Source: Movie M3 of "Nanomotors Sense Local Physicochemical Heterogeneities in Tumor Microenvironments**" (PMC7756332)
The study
The authors drive helical silica nanomotors containing iron through a 3D reconstituted basement membrane matrix holding human breast cancer cells or non-cancerous breast epithelial cells. A rotating magnetic field turns each helix so that it propels itself. They use the nanomotors' motion to probe the extracellular matrix around the cells.

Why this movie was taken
To test the effect of surface coating. An uncoated nanomotor and one coated with perfluorooctyltriethoxysilane (PFO), which shields its surface from charged surroundings, are driven simultaneously near an MDA-MB-231 breast cancer cell. The field is 150 Gauss rotating at 3 Hz. Single greyscale view, apparently transmitted light, with no fluorescent marker. When on-screen labels appear, a red box marks the uncoated nanomotor and a green box the PFO-coated one; the cell itself is not labelled. Frame interval, playback speed and scale are not given.

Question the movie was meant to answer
Does the PFO coating affect how a nanomotor behaves in the matrix near a cancer cell, compared with an uncoated one in the same field?

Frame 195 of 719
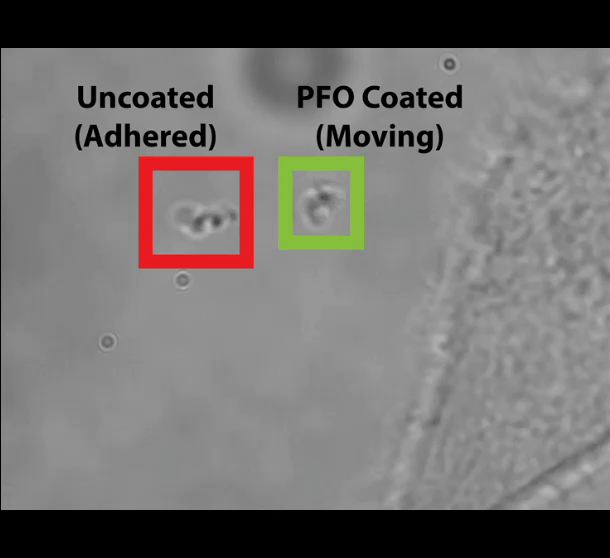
An MDA-MB-231 cell, from an invasive breast cancer line, sits in a reconstituted basement membrane, a hydrated mesh typically rich in laminin, collagen IV and heparan sulfate proteoglycans. Its broad, granular body, probably dense with organelles and vesicles, ends in a thinner, ruffled-looking margin facing the two nanomotors. The mesh between them looks almost featureless because its fibres are too fine to resolve in unlabelled transmitted light, so the motors have to report on it mechanically.

Cancer cells remodel nearby matrix with secreted proteases and glycan-bearing molecules. Charged sugars could hold a bare motor electrostatically, but sialic acid is negatively charged [PMC7321191] and bare silica generally is too, so an attraction would probably need bridging cations or positively charged patches on the motor or matrix. A rotating field turns each helix like a corkscrew, and it advances only if the magnetic torque overcomes drag and adhesion. The PFO coating should screen the charge interaction, so comparing the two motors in one field tests whether surface chemistry, rather than mesh stiffness or pore size, does the holding.

Both motors now lie outside the cell, the coated one nearer its margin. The uncoated helix lies lengthwise, while the coated one looks compact, probably tilted toward the viewing axis. The authors' labels call them adhered and moving, but one frame cannot confirm either.

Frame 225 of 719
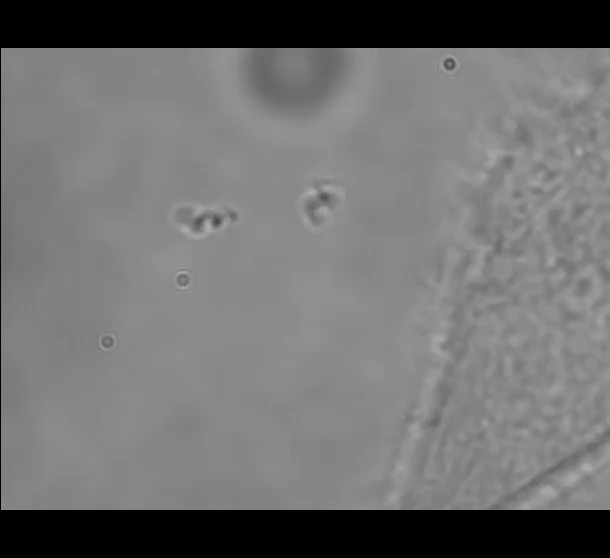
Neither motor nor the cancer cell visibly changed over this interval, so it says nothing yet about whether the matrix grips bare silica more strongly than PFO-coated silica. The uncoated helix keeps its place and lengthwise pose, but the coated one, labelled as moving, is just as still and shows the same tilted outline. A helix turning with a 3 Hz field should change its appearance as it rotates, and the cell's granules and ruffled margin are also unchanged, so the authors probably held one image while the labels were shown.

The stillness of the uncoated motor therefore cannot be counted as adhesion here. With the labels now gone, these positions serve as the starting point: if surface charge does the holding, the coated helix should advance through the mesh while its bare neighbour stays put under the same field.

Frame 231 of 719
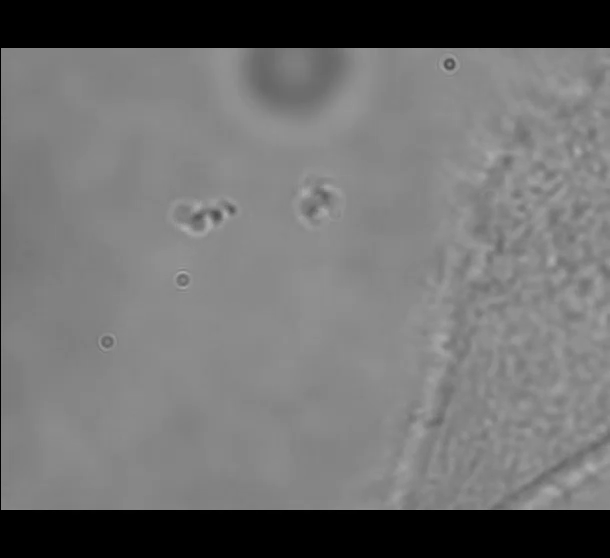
Both nanomotors now turn with the field, and the bare helix appears to be held at one end rather than gripped along its length. Its broad head, probably the silica bead on which the helix was grown, keeps its place while its thin tail swings to one side and back. The matrix around the tail must therefore yield or leave fluid-filled room, while something at the head resists; electrostatic binding to charged matrix sugars would fit, but so would a local snag in the mesh or simply the greater drag on a bulky bead. Helices are also known to wobble at low rotation frequencies, so swinging alone does not prove adhesion.

The PFO-coated helix changes from a compact to an elongated outline and back as it reorients, but its centre shifts only slightly, with no clear advance yet. The cancer cell's margin does not shift with them, so this motion belongs to the motors, not to the cell or to drift of the whole sample.

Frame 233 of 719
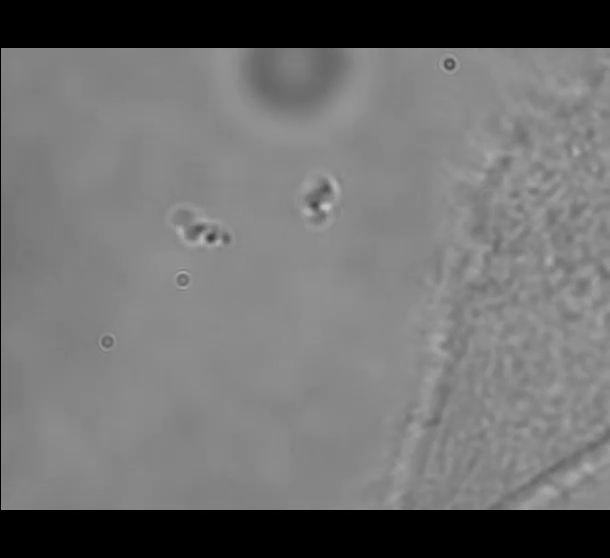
The bare helix is still pivoting about its head: its tail has swung across to the opposite side while the head shifts only slightly, which fits a local hold at that end but would also be expected from the greater drag on a bulky bead. Magnetic torque evidently still moves the shaft, so any bond between silica and charged matrix sugars is not gripping its whole length. Intact basement membrane gels generally have pores far smaller than this sweep, so the tail is probably bending a soft mesh or moving in a fluid-filled pocket. How far that disturbance spreads cannot be read, because no matrix marker is resolved around the tail.

The PFO-coated helix also reorients, its outline becoming narrower and sharper as its tilt changes, yet its centre barely moves. Because a helix should advance by no more than about one pitch per turn, and this is only about a third of a turn, so brief an interval cannot show whether the coating frees it. The cancer cell's margin holds its position.

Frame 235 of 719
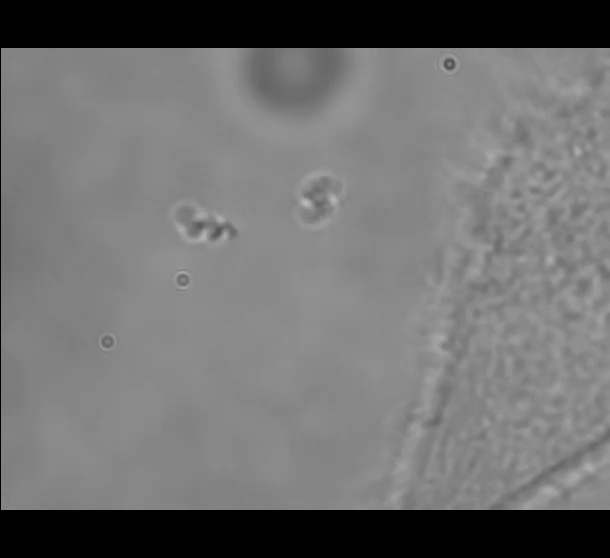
The bare helix is still being turned by the field, and its tail now swings partway back while its corkscrew turns come into clearer view. The shaft also looks slightly longer, so it is probably tilting into the focal plane and tracing a cone rather than sweeping flat. The matrix around it therefore gives way in depth as well as sideways, or leaves a fluid-filled pocket. The head again shifts only slightly, but so short a view cannot separate a bond to matrix sugars from the drag on a bulky bead.

The PFO-coated helix broadens and loses contrast around an almost unchanged centre, as expected if it is tipping toward the viewing axis. Both motors thus seem to precess without clear advance, and no coating effect is evident yet. The cancer cell's margin holds still, so any matrix disturbance is too small or too local to reach it visibly.

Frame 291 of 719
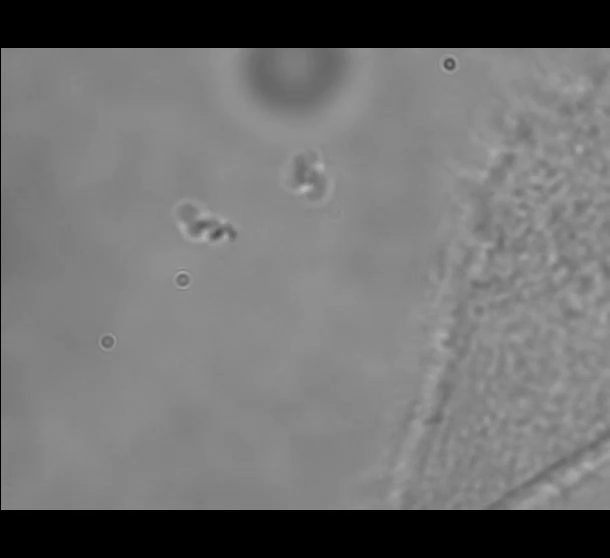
The coated helix is now moving through its surroundings while its bare neighbour stays anchored, the first sign here of a difference between the two surfaces. The PFO-coated motor has shifted about 0.4 of a bare-helix length over roughly ten turns, obliquely along the cancer cell's margin and away from it, which is more than its wobble within one turn. The uncoated helix still swings its tail through the same sweep, but its head comes back to the same place. A bulky head's drag would slow it but not stop it, so a real hold again looks likely, and electrostatic binding to charged matrix sugars would fit.

The cell and the bare motor's head move together by only a few hundredths of a bare-helix length, so drift of the sample cannot explain the coated motor's travel. Yet the coated motor gains far less than a pitch per turn, so its rotation is mostly slip or precession, and it may partly be tumbling rather than corkscrewing. With only one motor of each kind, a local snag or differences in shape or magnetisation could also explain the contrast. The cell's margin has moved only with this shared drift.

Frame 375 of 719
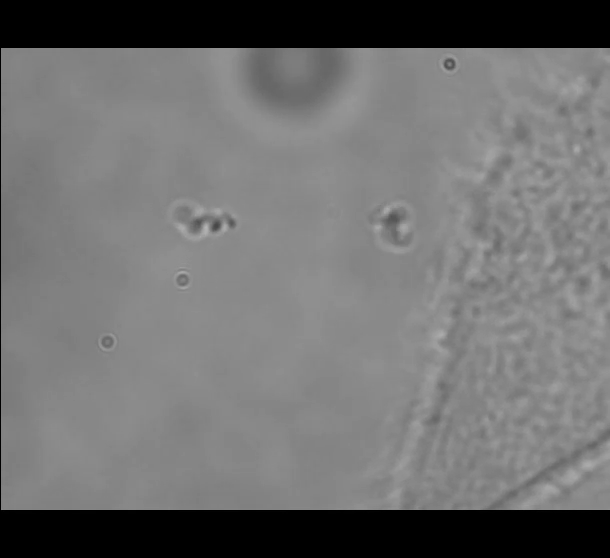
The PFO-coated motor first reverses its earlier excursion and then travels through the matrix toward the cancer cell, while the bare one stays tethered. By about frame 315 the coated motor is back within a tenth of a bare-helix length of its starting site, so its first movement was out and back. It then covers a little over one bare-helix length in about ten turns, closing much of the gap to the cell margin. An out-and-back path followed by a new heading looks like steering by the field, although the field direction is not recorded here.

The bare helix repeats the same sweep around the same head position. That head follows only the small drift shared with the cell, so it is fixed to the sample, and drift of the sample is far too small to explain the coated motor's trip. Torque still reaches the bare motor, but a persistent hold, plausibly silica bound to charged sugars, cancels its advance. The two motors occupy different patches of matrix, however, so a local snag remains possible.

The coated motor's outline often lies across its path, so it is probably still precessing or tumbling rather than corkscrewing cleanly. The cell margin shows no clear response to its approach.

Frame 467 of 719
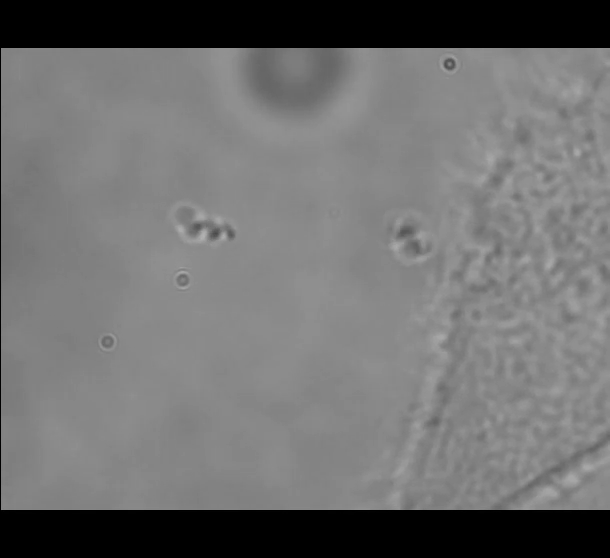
The PFO-coated motor is stopped for a time on its approach to the cancer cell. It edges closer until about frame 415, then from about 419 to 451 it stays in one place with an almost unchanged outline, for roughly five turns of its neighbour, before turning again. The bare helix keeps its full tail sweep meanwhile, so the rotating field is still on and still delivers torque. Something local therefore probably held the coated motor, such as a denser patch of pericellular glycan, a mesh snag or weak residual adhesion; a magnetic moment briefly lying where the field could not turn it is a less likely alternative. Its net gain over the whole interval is only about a third of a bare-helix length. The coating thus does not remove every resistance near the cell, but this hold releases by itself, unlike that on the bare motor.

The bare helix pivots about the same head position, and such lasting anchoring under torque makes brief snagging less likely.

The cell's near margin, granules and far border shift together very slightly, and the bare motor's head shifts with them. That is small drift of the sample, not spreading or a response to the motor.

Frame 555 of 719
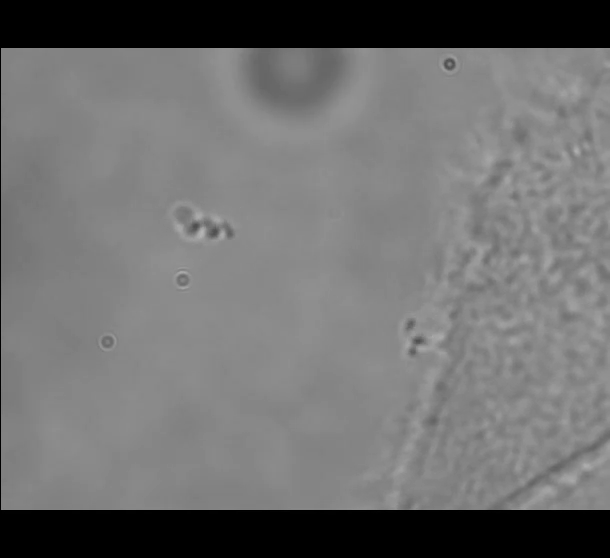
The PFO-coated motor has regained its pace, travelling about one and a half bare-helix lengths alongside the cancer cell and reaching the edge of its thin margin. The earlier arrest was therefore a passing hold, whether a weak bond that broke or a snag that gave way, and not a lasting grip by pericellular glycans. Over the latest turn the motor keeps changing its outline with little clear advance. The bare helix's sweep also narrows at that moment, so a change in the field may be contributing, but the time is too brief to tell.

The bare helix otherwise swings around the same head position, so the coating contrast persists even with the coated motor beside the cell. That fits shielding from charged matrix sugars, but one pair cannot exclude local matrix differences.

The cell margin beside the motor shows no clear indentation or retraction, and overlap in projection does not prove contact. The cell as a whole shifts back slightly together with the bare motor's head, which is sample drift rather than cell movement.

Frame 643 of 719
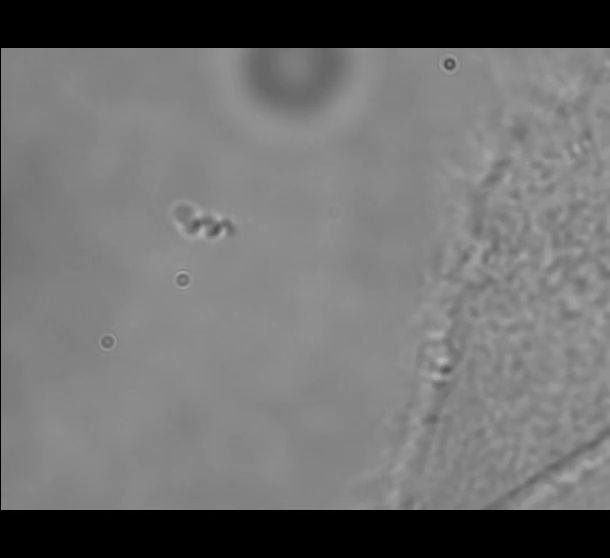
The PFO-coated motor lingers just outside the cancer cell's thin margin and moves onto it, in projection, only near the end of this interval. It gains about half a bare-helix length, far less than the one and a half it recently covered, and for most of the time drifts to and fro near one site. Its outline keeps changing, so it is turning and not locked. Close-surface drag, a denser pericellular glycan coat or weak residual adhesion could each slow it here, as could steering.

Its dark turns give way to bright bands and then concentric rings while it is still beside the cell, before it overlaps the margin. The cell's own refraction therefore cannot be the main cause, and the motor has probably changed height, which would also hide some of its travel from this view. It may then pass over or under the margin; neither contact nor entry is shown.

The bare helix still swings around the same head position. The contrast therefore remains one of mobility, with coating apparently reducing anchoring rather than abolishing resistance. The cell margin shows no clear indentation or retraction.

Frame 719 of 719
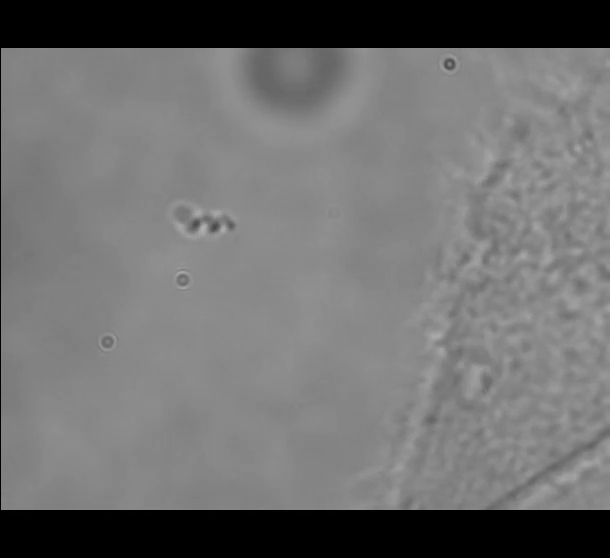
The PFO-coated motor has crossed the cancer cell's thin margin in projection and now lies over or under the granular body, so the slow spell at the edge was not a lasting hold. It barely advances until about frame 661, then covers about 0.6 of a bare-helix length inward by about 701, and slows again. During the first pause the bare helix also almost stops sweeping, rocking only slightly for about three turns while the coated motor keeps changing outline. That points to a change in the field or its direction rather than firm residual adhesion of the coated motor.

Its outline now often blurs into a ring with a bright centre, as if it remains away from the focal plane and is probably gliding past the cell. The margin it crossed shows no gap, and nearby granules are not visibly pushed aside, so nothing demonstrates entry into the cytoplasm, though projection cannot exclude it.

The bare helix then resumes its swing about the same head, which moves only with the slight drift it shares with the cell. This pair therefore supports PFO relieving anchoring, plausibly by shielding silica from charged matrix sugars, but the charge mechanism itself is not tested here.

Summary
A rotating field supplies torque to both helices, and their surroundings decide whether rotation becomes travel. The image is held through about frame 225 while labels are shown. By frame 231 both motors turn: the bare helix swings its tail about a nearly fixed head, and the PFO-coated helix changes outline with little advance. The coated motor shifts about 0.4 of a bare-helix length by frame 291, returns almost to its start by about 315, then heads for the MDA-MB-231 cell. From about 419 to 451 it stops, its outline almost fixed, while the bare helix keeps swinging. It then turns again, reaches the thin margin by frame 555, lingers there while apparently changing height, crosses onto the margin by 643 and overlaps the granular body by 719. The bare motor's head stays in place throughout, moving only with a slight drift it shares with the cell. Surface binding to charged matrix sugars plausibly causes that hold, while PFO would weaken it. The cell margin shows no clear indentation or retraction, and overlap in projection does not establish contact or entry.

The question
Partly. The PFO-coated nanomotor travels and the uncoated one does not, under the same field. Frames 231 to 235 show that both respond to torque, so the bare motor is not simply magnetically dead. Frames 375 and 555 show the coated motor leaving its starting site and reaching the cell, and frame 719 shows the bare head still in place. The difference in mobility is clear, but its cause is not, and the coated motor is not immune to being held, since it stops for about five turns near the cell. With one motor of each kind in different matrix patches, a local snag, helix shape or magnetisation could contribute. Charge shielding is the authors' rationale and fits, but nothing here measures charge or adhesion.

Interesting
1. The bare helix is held at its head while its tail sweeps (frames 231 to 719), and the head follows the sample's small drift together with the cell. Binding may need only one patch, perhaps the broad bead. I am confident of the pivot, unsure of its cause. Coating only head or tail, or removing sialic acid or heparan sulfate enzymatically, would test this.

2. The coated motor's pauses near the cell seem to differ in kind. At frames 419 to 451 it stops turning while the bare helix sweeps fully, which points to a local hold that later releases, by pericellular glycan, mesh or residual adhesion; confidence is moderate. At 643 to 661 it keeps turning in place while the bare helix almost stops sweeping, which points to a change in the field; confidence is low to moderate. Repeated approaches with a logged field direction, with and without hyaluronidase, would separate these.

3. The coated motor overlaps the margin and body without visible cell deformation, and its outline turns to rings before it reaches the margin (about frames 603 to 621). It probably changes height and passes over or under the cell through compliant or fluid-filled matrix; confidence is moderate for a height change, low for the route. Confocal stacks with labelled membrane, matrix and motor would show it.

